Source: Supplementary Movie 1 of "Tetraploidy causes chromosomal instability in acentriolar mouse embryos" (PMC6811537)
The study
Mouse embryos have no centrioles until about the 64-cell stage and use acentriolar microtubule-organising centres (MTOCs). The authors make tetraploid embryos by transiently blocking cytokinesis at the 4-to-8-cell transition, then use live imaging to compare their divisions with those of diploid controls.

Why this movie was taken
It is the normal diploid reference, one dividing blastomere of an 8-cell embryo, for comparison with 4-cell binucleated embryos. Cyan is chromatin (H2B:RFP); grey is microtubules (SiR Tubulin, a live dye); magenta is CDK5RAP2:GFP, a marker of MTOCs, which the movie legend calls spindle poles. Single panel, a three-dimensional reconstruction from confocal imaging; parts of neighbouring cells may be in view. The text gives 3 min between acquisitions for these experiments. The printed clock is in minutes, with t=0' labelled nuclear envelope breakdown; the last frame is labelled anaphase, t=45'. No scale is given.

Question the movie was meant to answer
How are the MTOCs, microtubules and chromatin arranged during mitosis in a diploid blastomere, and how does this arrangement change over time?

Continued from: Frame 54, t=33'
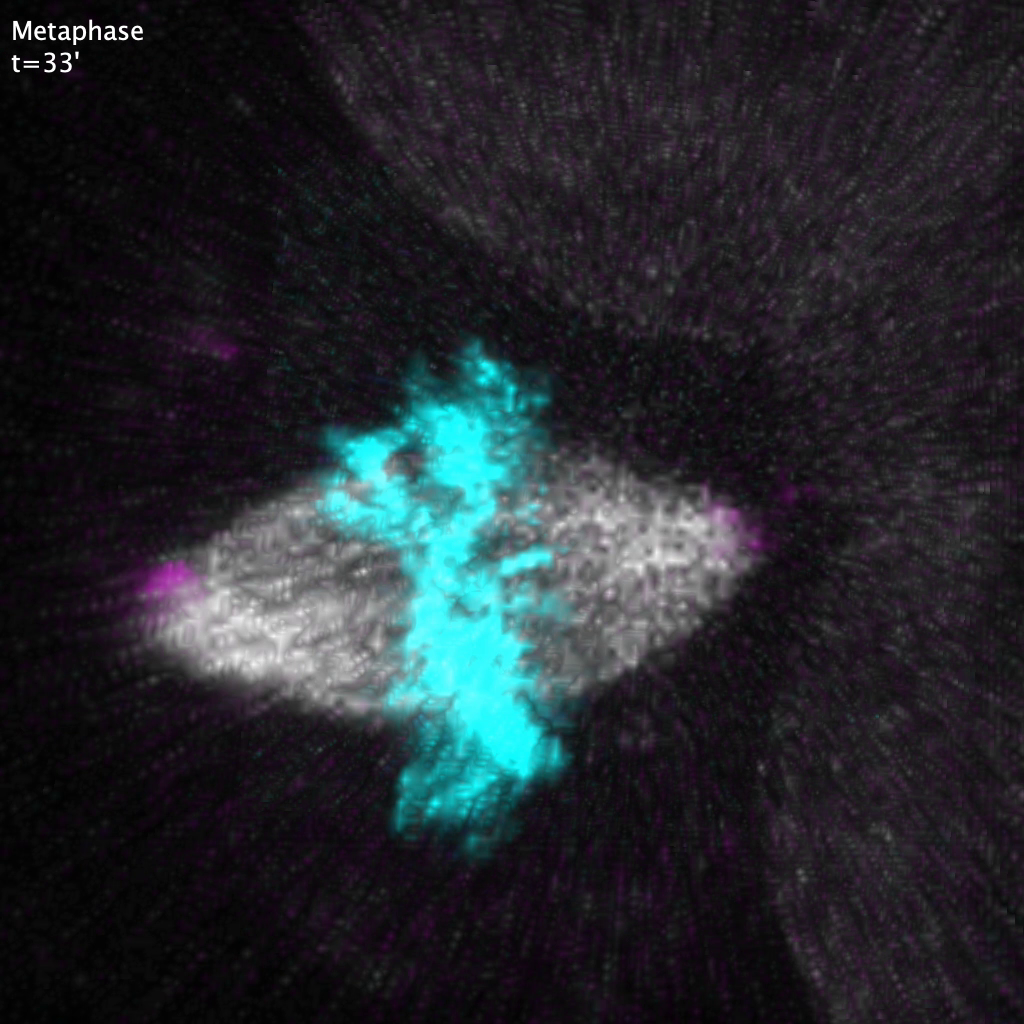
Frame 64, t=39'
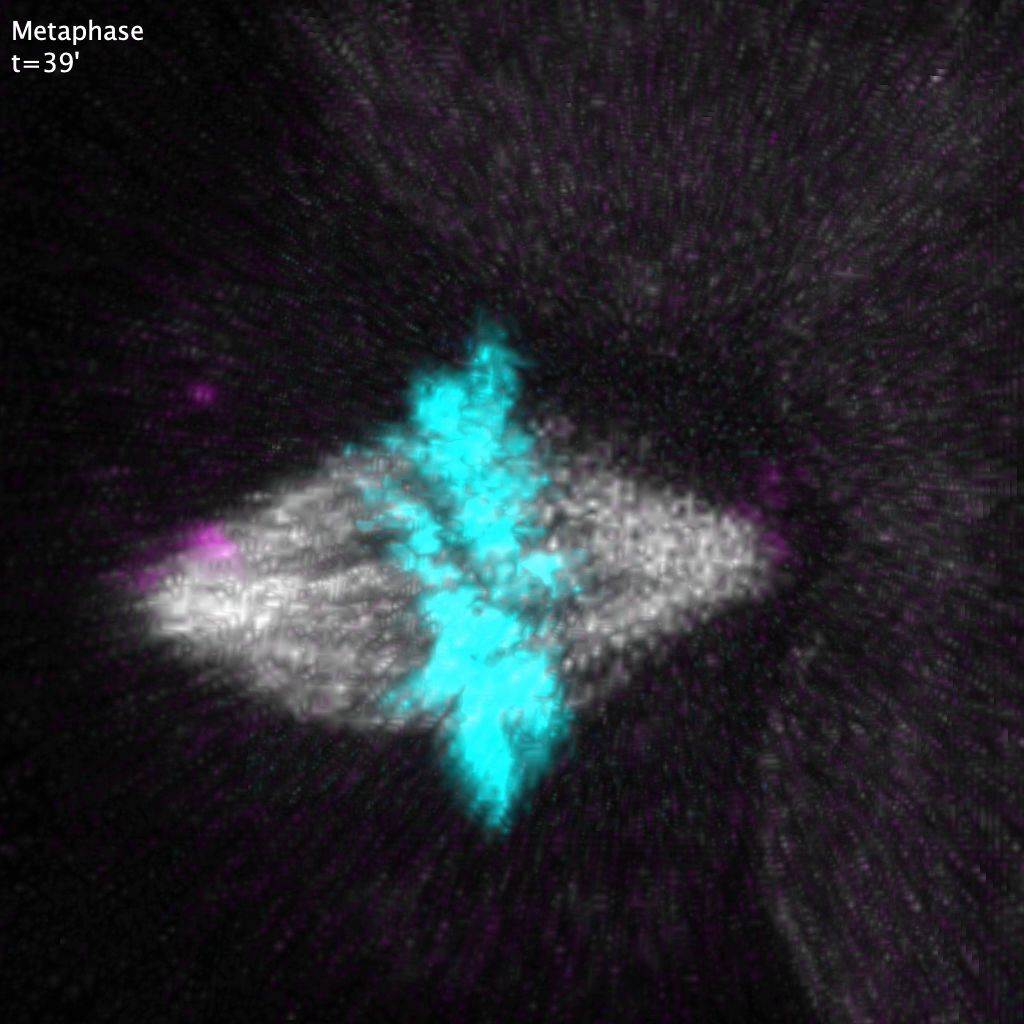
The blastomere is tightening its metaphase plate within a spindle of nearly constant length. By 36' the lobe bulging toward the first pole has largely been drawn back and the splayed arms at one plate edge have gathered in, consistent with balanced kinetochore pulling and chromokinesin pushing. By 39' the plate is more compact along the spindle axis, though short projections point both ways. Gaps within it could be loosely packed arms or a plate seen obliquely; two separate sister sets are not visible.

The first half-spindle now shows distinct strands converging on a bright tip, probably maturing kinetochore fibres. Yet its CDK5RAP2 focus has slid onto the flank, with only a faint tail at the tip, so microtubule focusing does not require MTOC material exactly at the apex. At the other pole, the cap has broken up into several smaller foci around a sharper tip. Their combined CDK5RAP2 is about the same as at 33', so this pole is rearranging its MTOC material rather than losing it, and the patch beyond now lies almost against the spindle's flank. The off-spindle focus has moved closer to the first pole's focus but remains separate, suggesting slow, unfinished clustering.

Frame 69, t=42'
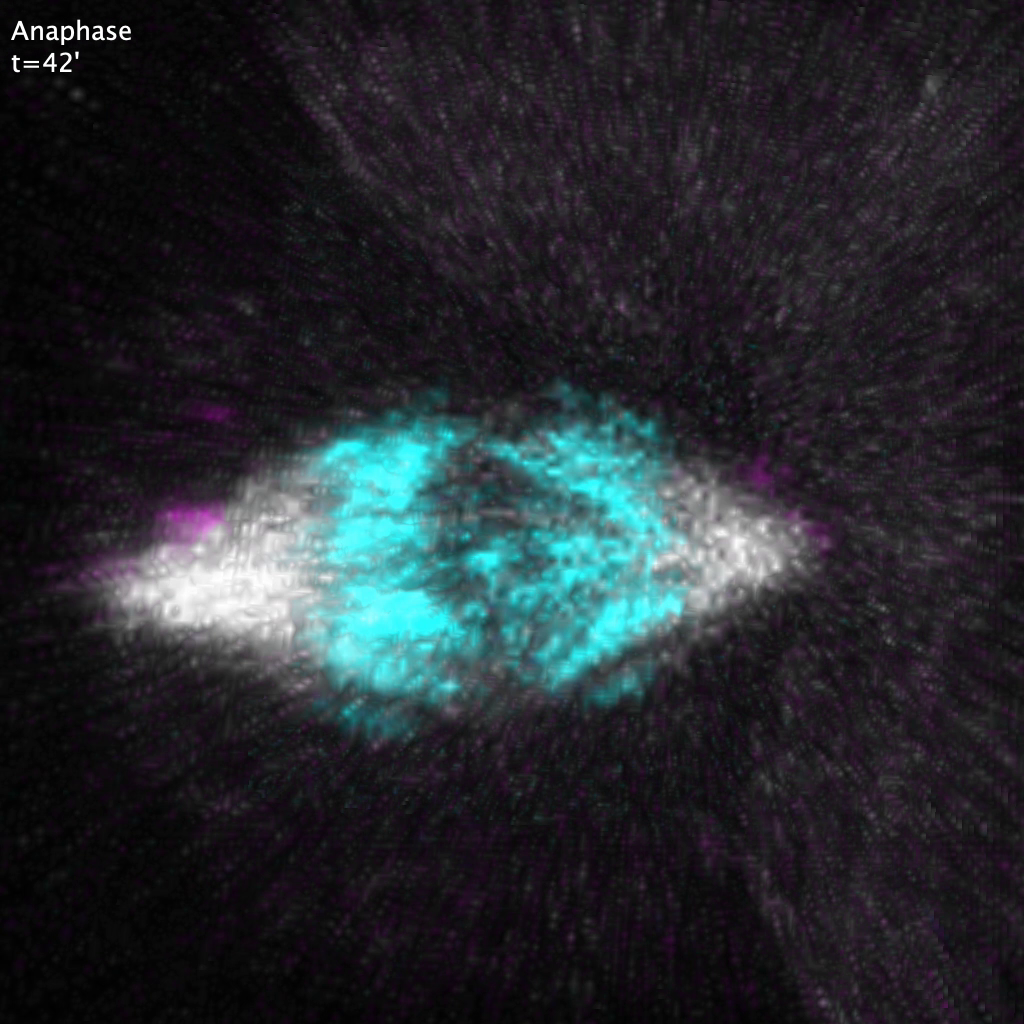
The blastomere has entered anaphase. Between 39' and 42' the single plate split into two chromatin sets, so the checkpoint has probably been satisfied, letting APC/C activate separase to cut cohesin. Two movements contribute about equally to the separation so far. Each set has moved nearer its pole, cutting that distance by roughly a sixth, as expected of anaphase A and shortening kinetochore fibres. The spindle has also lengthened by about 15%, far more than in any metaphase interval, so anaphase B has started as well. Tubulin between the sets has thinned by about a third. The set nearer the second pole forms a chevron pointing poleward, as expected if centromeres lead and telocentric arms trail. Splayed arms have been drawn in.

Some chromatin remains between the sets; it could be trailing arms, a lagging chromosome, or part of a set seen obliquely.

CDK5RAP2 is still on the flank of the first half-spindle, in a few smaller foci at the second pole's tip and flank, and in a dim off-spindle focus. Separation therefore began without symmetrical or fully clustered MTOCs, although both microtubule poles are sharply tapered.

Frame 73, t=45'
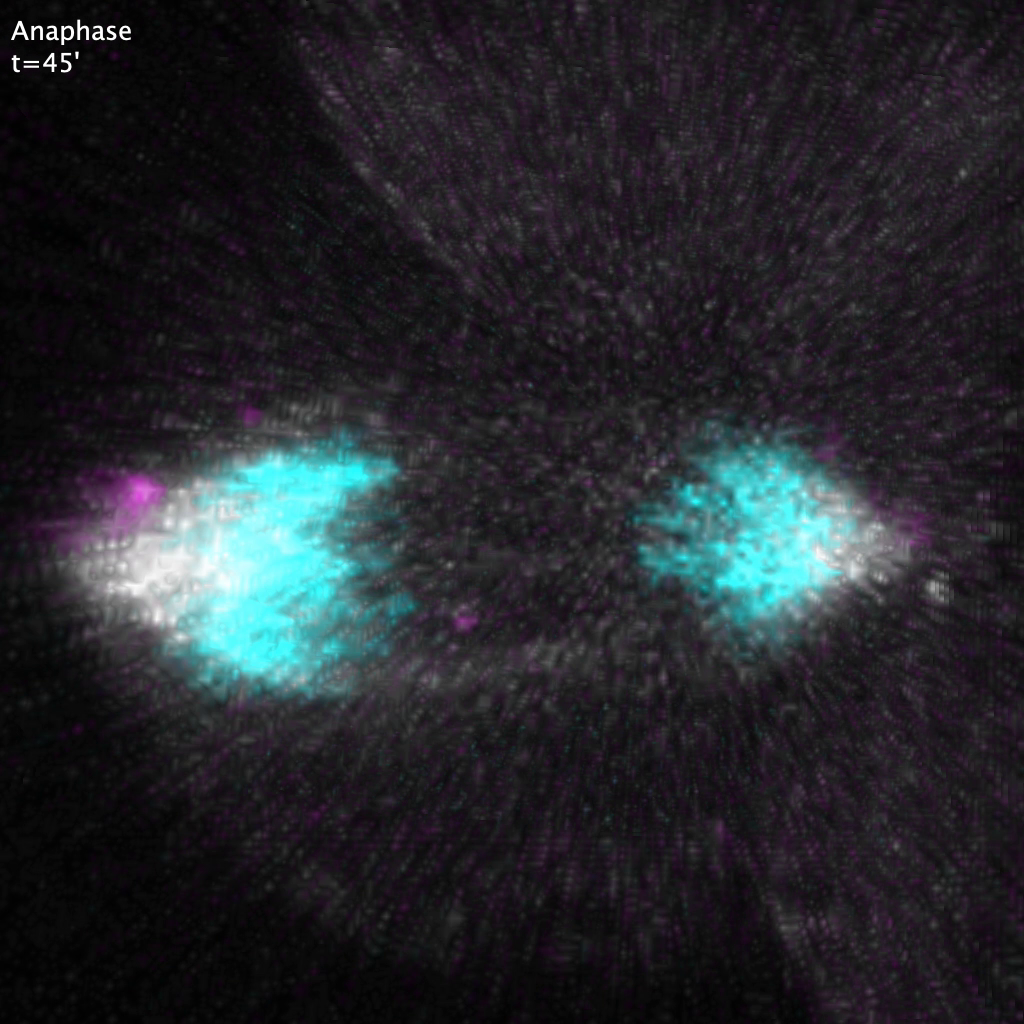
The blastomere has pulled its two chromosome sets fully apart, with anaphase A and B sharing the work about equally. The distance between sets has more than doubled in 3 min. The poles have moved apart by close to a fifth of spindle length, while both microtubule cones between chromatin and pole have shortened. Kinetochore-fibre shortening probably supplies about half the movement, with midzone sliding or cortical pulling supplying the rest.

Chromatin fingers trail toward the midzone, as expected of arms behind leading centromeres. The material between the sets at 42' has cleared, so it was not a persistent laggard, and no bridge is visible. The sets' unequal apparent sizes may reflect viewing angle. Tubulin in the gap has thinned further, leaving faint strands, while it has brightened in the surrounding cytoplasm but not in the neighbours, consistent with spindle disassembly and microtubules regrowing outside it. No furrow is evident.

CDK5RAP2 has travelled outward with the first pole and brightened there, while the second pole's signal has fallen by more than half, so the imbalance has widened; depth could exaggerate it. The off-spindle focus has been left behind, and another small focus now lies between the sets. This diploid cell thus segregated its chromosomes without visible bridges or laggards despite uneven, incompletely clustered MTOCs.

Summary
This blastomere built its spindle without centrioles, probably by combining microtubule nucleation at MTOCs and near chromatin with motor-driven sorting. At 0' its condensing chromatin still filled a nucleus-shaped sphere; collapse by 9' suggests that the envelope gave way mainly after 6'. By then a CDK5RAP2-bearing MTOC had a microtubule tuft, and weaker microtubule patches lay among the chromosomes, including on the far side. By 12' these had become a lopsided bipolar array. By 15' two MTOC foci had become one at the first pole and the spindle had lengthened by roughly a fifth, while the opposite half grew with little CDK5RAP2 on its tip.

After 18' the chromosomes congressed within a spindle of fairly steady length, forming a plate by about 27' that was ragged at 33' and more compact by 39'. CDK5RAP2 built up at the second pole from 27', peaked as a cap at 33', split into smaller foci without much loss by 39', then fell by more than half at 45'. Sister sets separated between 39' and 42' and were far apart by 45', with chromosome-to-pole movement and pole separation contributing about equally. No bridge or persistent laggard was visible, but the movie ends before cytokinesis.

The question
MTOCs begin as a few foci, one beside the brightest early microtubules (9'), and gather mainly at one pole (12'–21'). A faint patch lies beyond the second half-spindle from 12', and that pole is clearly marked only from 27'–33'. Small foci remain off the spindle throughout. Microtubules go from diffuse (0') to several patches (9'), to lopsided and bipolar (12'–15'), then to two tapered halves (33'–39'). Chromatin collapses, congresses between the halves, and separates toward both poles (42'–45').

The movie answers clearly for microtubules and chromatin, and partly for MTOCs: weak signal, spindle tilt and 3 min sampling limit tracking. One cell cannot establish the diploid norm or show how tetraploid cells differ. The paper's companion movie of a binucleated cell also shows one pole much richer in CDK5RAP2 and foci left off the spindle, so this unevenness is probably not a mark of ploidy.

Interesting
1. The second half-spindle grew from microtubules on the far side of the chromatin (9'–12') well before clear CDK5RAP2 marked its pole (27'–33'). Chromatin-driven or branching nucleation may build it. Moderate confidence, since weak MTOCs could be hidden and a faint patch lay beyond that end from 12'. Image endogenous CDK5RAP2, γ-tubulin and pericentrin together with EB3 comets, then perturb RanGTP or augmin.

2. The main CDK5RAP2 focus sat on the flank of a tapered pole (36'–45'). Motors and crosslinkers such as dynein–NuMA may focus microtubules without MTOC material at the apex. Moderate confidence, because projection could displace it. Rotate the original volumes, and acutely inhibit dynein or NuMA.

3. Small CDK5RAP2 foci stayed outside the poles, at 45' one lay between the sister sets, and the two poles entered late anaphase with very unequal CDK5RAP2. Daughters might therefore inherit unequal MTOC material, with unknown effects on their next spindles. Low confidence: identities between frames are uncertain, depth affects brightness, and some foci could be aggregates. Photoconvert CDK5RAP2, track it through cytokinesis, test for γ-tubulin and regrowth after microtubule depolymerisation, and compare sister divisions.

